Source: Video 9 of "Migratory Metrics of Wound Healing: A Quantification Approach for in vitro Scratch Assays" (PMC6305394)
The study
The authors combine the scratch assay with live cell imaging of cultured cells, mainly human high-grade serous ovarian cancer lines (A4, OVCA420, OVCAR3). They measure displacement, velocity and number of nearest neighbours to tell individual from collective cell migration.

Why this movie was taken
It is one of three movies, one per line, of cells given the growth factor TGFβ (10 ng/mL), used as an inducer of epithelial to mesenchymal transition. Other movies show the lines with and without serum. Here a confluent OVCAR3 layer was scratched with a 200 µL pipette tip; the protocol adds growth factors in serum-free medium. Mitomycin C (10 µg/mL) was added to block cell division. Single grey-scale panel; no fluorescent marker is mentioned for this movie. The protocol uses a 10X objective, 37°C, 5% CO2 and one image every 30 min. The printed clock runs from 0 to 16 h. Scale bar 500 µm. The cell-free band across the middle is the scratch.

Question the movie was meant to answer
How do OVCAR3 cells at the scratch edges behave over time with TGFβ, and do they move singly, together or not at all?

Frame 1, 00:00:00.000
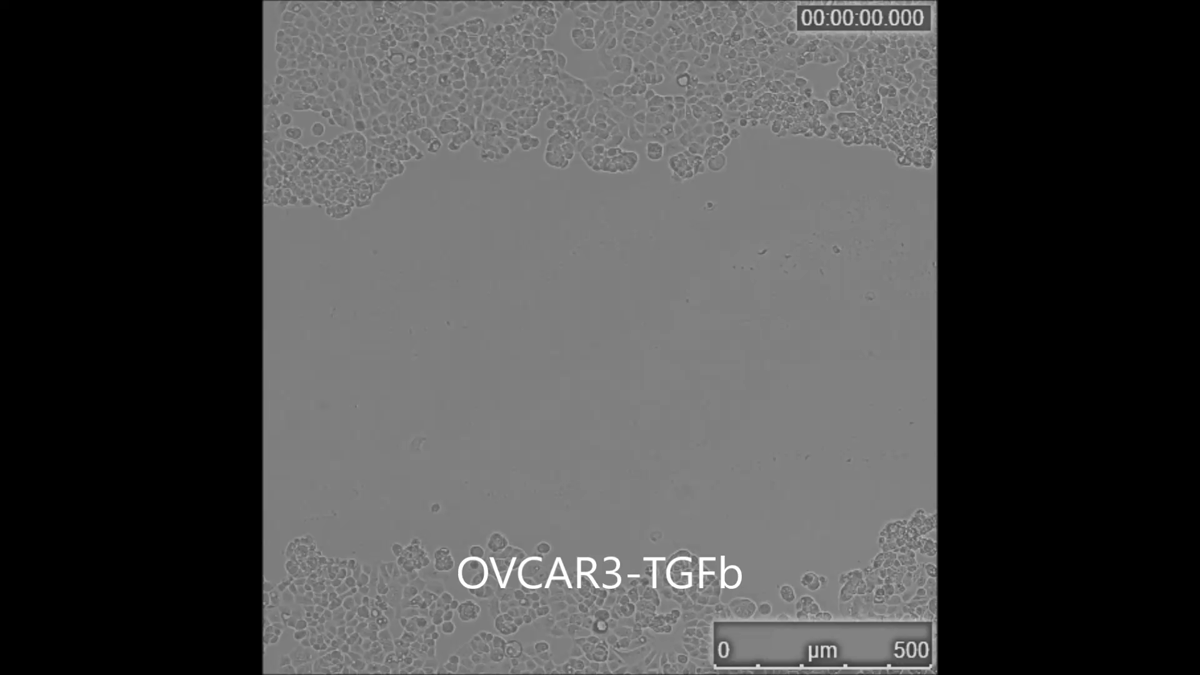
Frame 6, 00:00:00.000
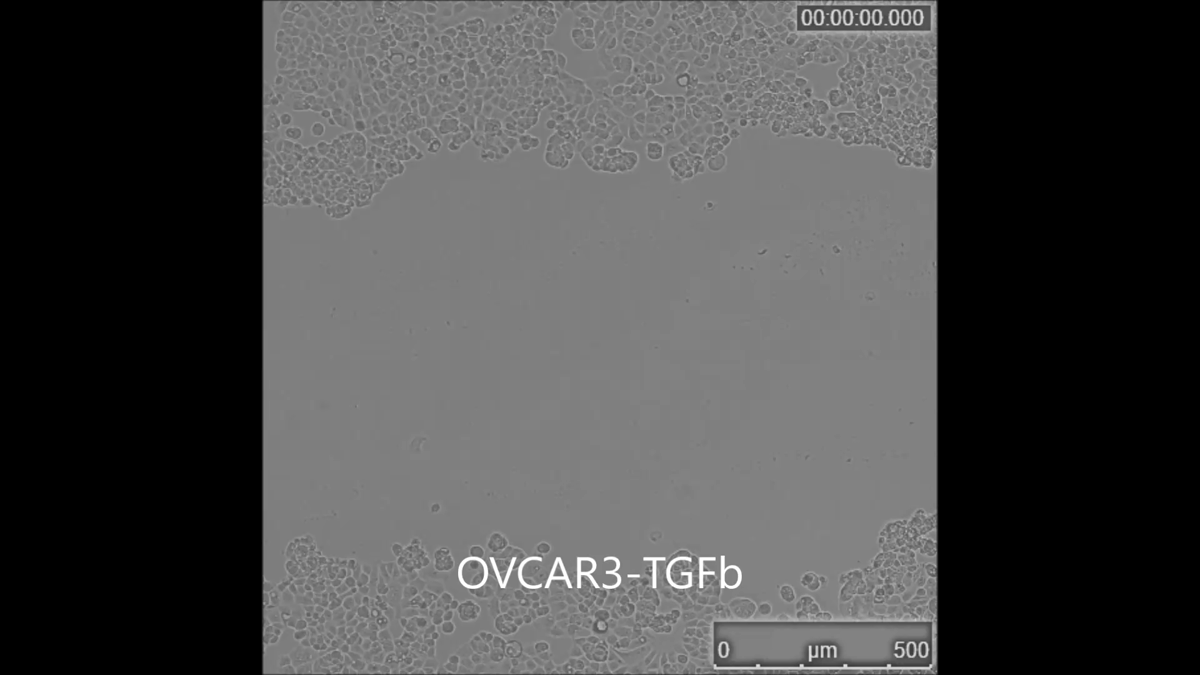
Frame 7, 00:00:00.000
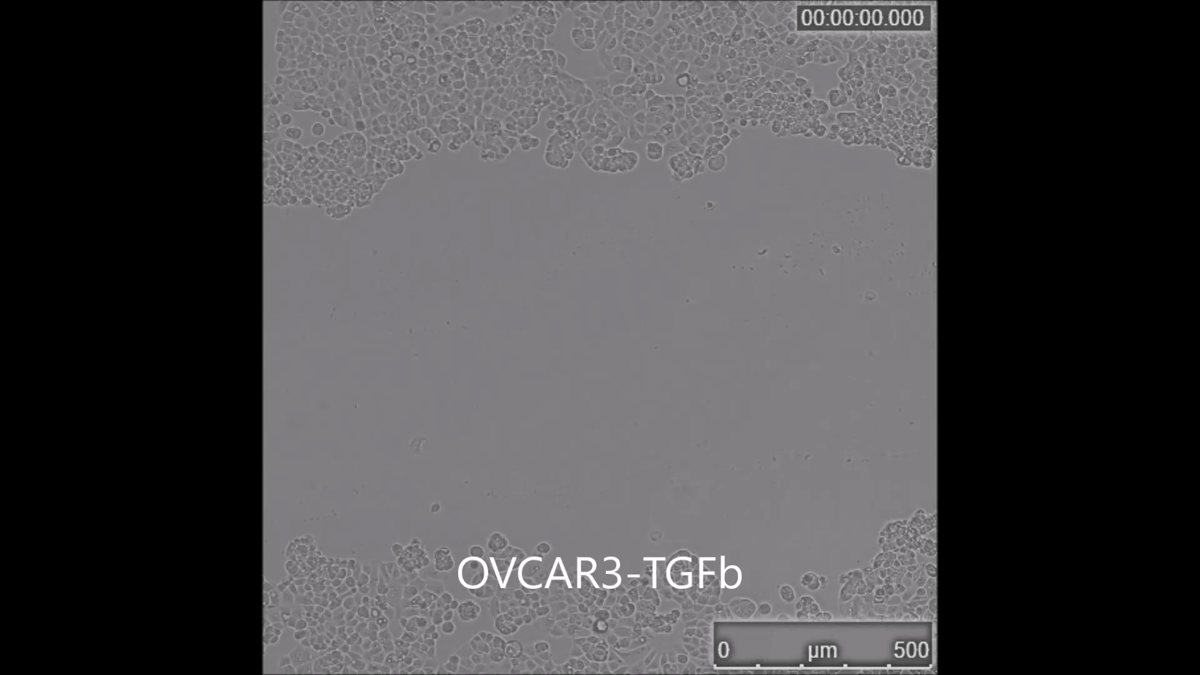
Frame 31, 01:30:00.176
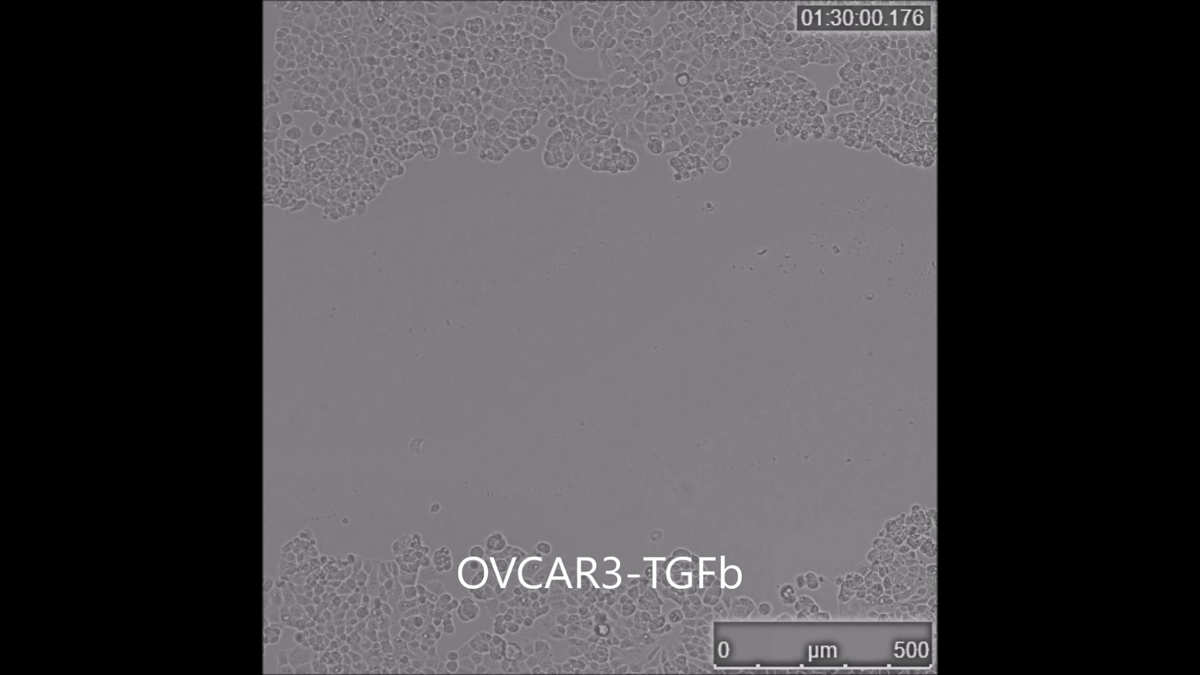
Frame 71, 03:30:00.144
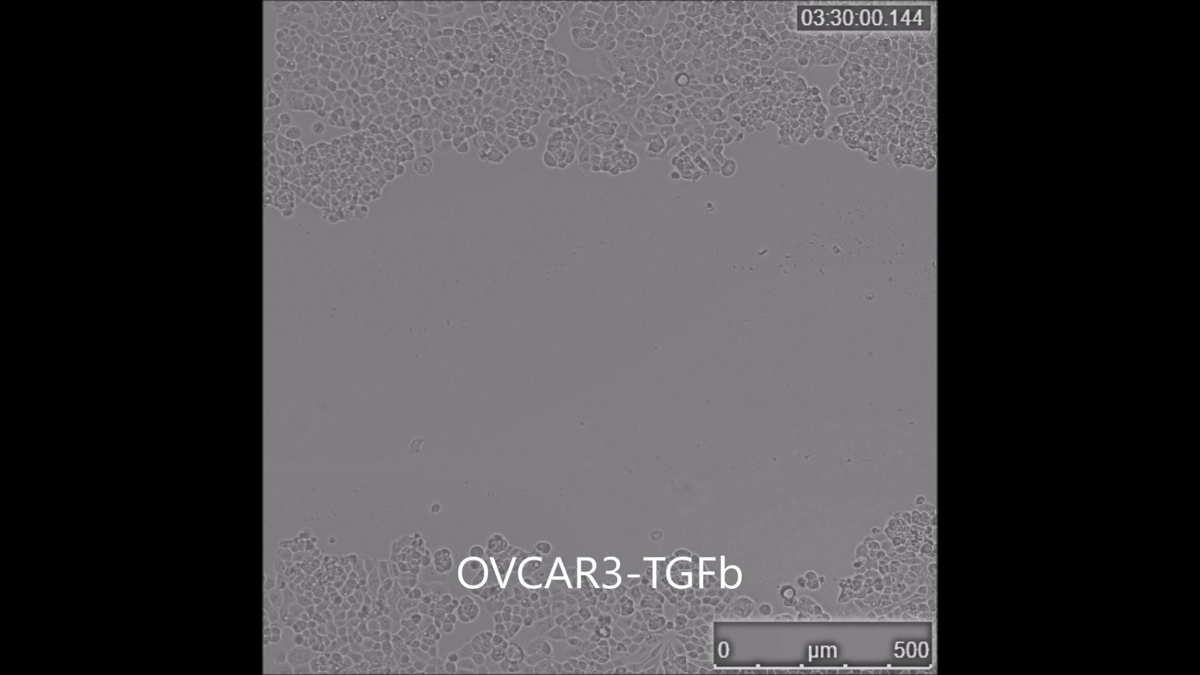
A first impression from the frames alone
The same sheet fills its internal holes but hardly enters the scratch. Seen: the largest hole shrinks slowly to 9 h, then quickly, and is down to about a tenth of its first area by 14.5 h, while the front a short distance away creeps only tens of micrometres. Inference: these cells can spread and move, so a general motility block by mitomycin C, serum-free medium or TGFβ is not a sufficient explanation. Two mechanisms would give the contrast. Geometry: a closed concave rim can use a contractile ring or spread from all sides. Substrate: the tip may have stripped deposited matrix from the scratch but not from the hole. The second would mean the assay partly measures scratch damage to the substrate.

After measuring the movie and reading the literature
Small holes close at the scratch edge's pace
In one film of slow ovarian cancer cells given TGFβ, small holes close while the scratch stays open chiefly because they are small: their rims creep inward by about 1–2 µm per hour, no faster than the scratch edge as far as this film can show.

Untested first: no movie here has a recoated or barrier-made gap, a cytoskeletal marker or an inhibitor. What moves the rims, and whether the tip harmed the substrate, cannot be settled. What can be tested is whether hole rims outrun the scratch front.

The picture the first reader saw is real. The largest hole behind the upper margin kept about half its area to 9 h and 5–20% at 14 h, while the upper front moved about 30 µm. Drift was negligible.

The inference fails for this TGFβ movie when area is turned into rim speed. A hole some 25 µm in inradius vanishes if its rim moves 25 µm; a scratch of roughly 0.9 mm hardly changes. Normal to the edge, 12 front segments had a median of 1.6–1.8 µm/h and hole rims 1.3–1.4. Only 3 of 10 measurable holes at one threshold, and 6 of 17 at another, beat the front median. The largest hole, at about 1 µm/h, was slower than all 3 front segments along the left lobe. The front's own speed, applied to the starting hole shapes, predicts closure at least as fast as seen. Both measures returned imposed synthetic speeds to within about 12%.

Several results cut the other way. A point-wise method puts holes ahead late in the film, 3.1 against 2.1 µm/h. Intervals are wide enough to hide a moderate hole advantage. In the serum movie most holes, 20 of 24, did beat the front median, and the point-wise interval excludes zero, although intervals on the medians include it and debris lies at that front. In the serum-free movie 5 of 17 did. The claim is therefore kept to the TGFβ movie.

Curvature may add something: along the scratch edge, concave bays advanced faster than protruding lobes, as reported for patterned gaps (PMC4510701). That could account for the serum result without substrate damage, but this is inference.

One part of the reading stands: these cells can spread and move, so motility is not fully blocked. This agrees with an earlier report on OVCAR3 under TGFβ (PMC4180856). The source paper reports slow passive collective behaviour for this line, and no discussion of holes was found in it.

The result is ordinary: in this film a size effect is enough, perhaps with a known curvature effect on top.

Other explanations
1. Curvature helps holes (contractile ring, or crowding from all sides): about 35% as an added effect, not exclusive of size. For: the curvature trend in front and holes, the late point-wise lead of holes, and the serum movie (20 of 24). Against: no net hole advantage in the TGFβ movie (3 of 10, 6 of 17). Mechanism not imaged.

2. The tip stripped matrix and slowed the front: about 10%, untested. For: the serum movie's hole lead would also fit it; groove-like lines are seen in the scratch of Video 3. Against: no front deficit in the TGFβ movie or, on the main measure, in Video 3, the one with grooves (5 of 17 and 6 of 17 holes faster), and bays of the scratch edge advance at hole-like speeds. Present edges may lie outside the tip's path.

3. Stranded cells spreading and rounded clumps flattening fill holes: about 30% as a contribution. For: cells in the left slot spread; clumps flatten by 16 h. Against: the largest hole shrinks visibly at its rim (a check picture). Share not measured.

4. Artefact of drift or focus: under 5%. Drift 0.4 px or less; conclusion unchanged by threshold; the debris shower after 14 h was left out of speed fits.

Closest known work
Nearest: PMC4510701 (opened at passages). Damage-free gaps of set shape; concave parts of the tissue edge advance faster, protruding parts slower, and purse-string matters more in small gaps. Same: the curvature trend. Differs: patterned gaps, mechanism imaged. Left as new here: only that in one OVCAR3 film with TGFβ, natural holes and a scratch front have similar rim speeds, which is a measurement, not a principle.

PMC12527913 (opened at passages): crawling at convex and purse-string at concave edges, linked to the endoplasmic reticulum. Differs: MDCK cells and intracellular imaging.

PMC4180856 (opened at passages): OVCAR3 scratch with 10 ng/mL TGFβ in low serum; most of the wound stays open at 72 h without TGFβ, over 50% closes with it, epithelial shape kept. Differs: no hole comparison.

PMC3053312 (abstract only): crawling alone can close wounds. PMC12731330 (abstract only): lists matrix damage as a limit of scratch assays.

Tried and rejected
Drift by phase correlation (0.4 px or less in main; one early 2 px shift in Video 3). Thresholds from 1.8 to 3.0 changed sizes, not the conclusion. Lower front measured only at the left (33 µm at 14 h), as label and scale bar cover the rest; lower-field hole tracks are noisy for the same reason, so upper holes were also counted alone. Masks for 14.5–16 h rejected because settling debris breaks segmentation. Video 3's lower front rejected: grooves and stray cells broke the mask. In Video 3 the upper holes alone split evenly (5 of 10; 5 of 8), so its direction is not firm. Per-column advance overstated synthetic rates (1.15 for 0.8), so contour-normal speed was used to compare. A crude dark-centre count rose from 231 to 265; not interpreted.

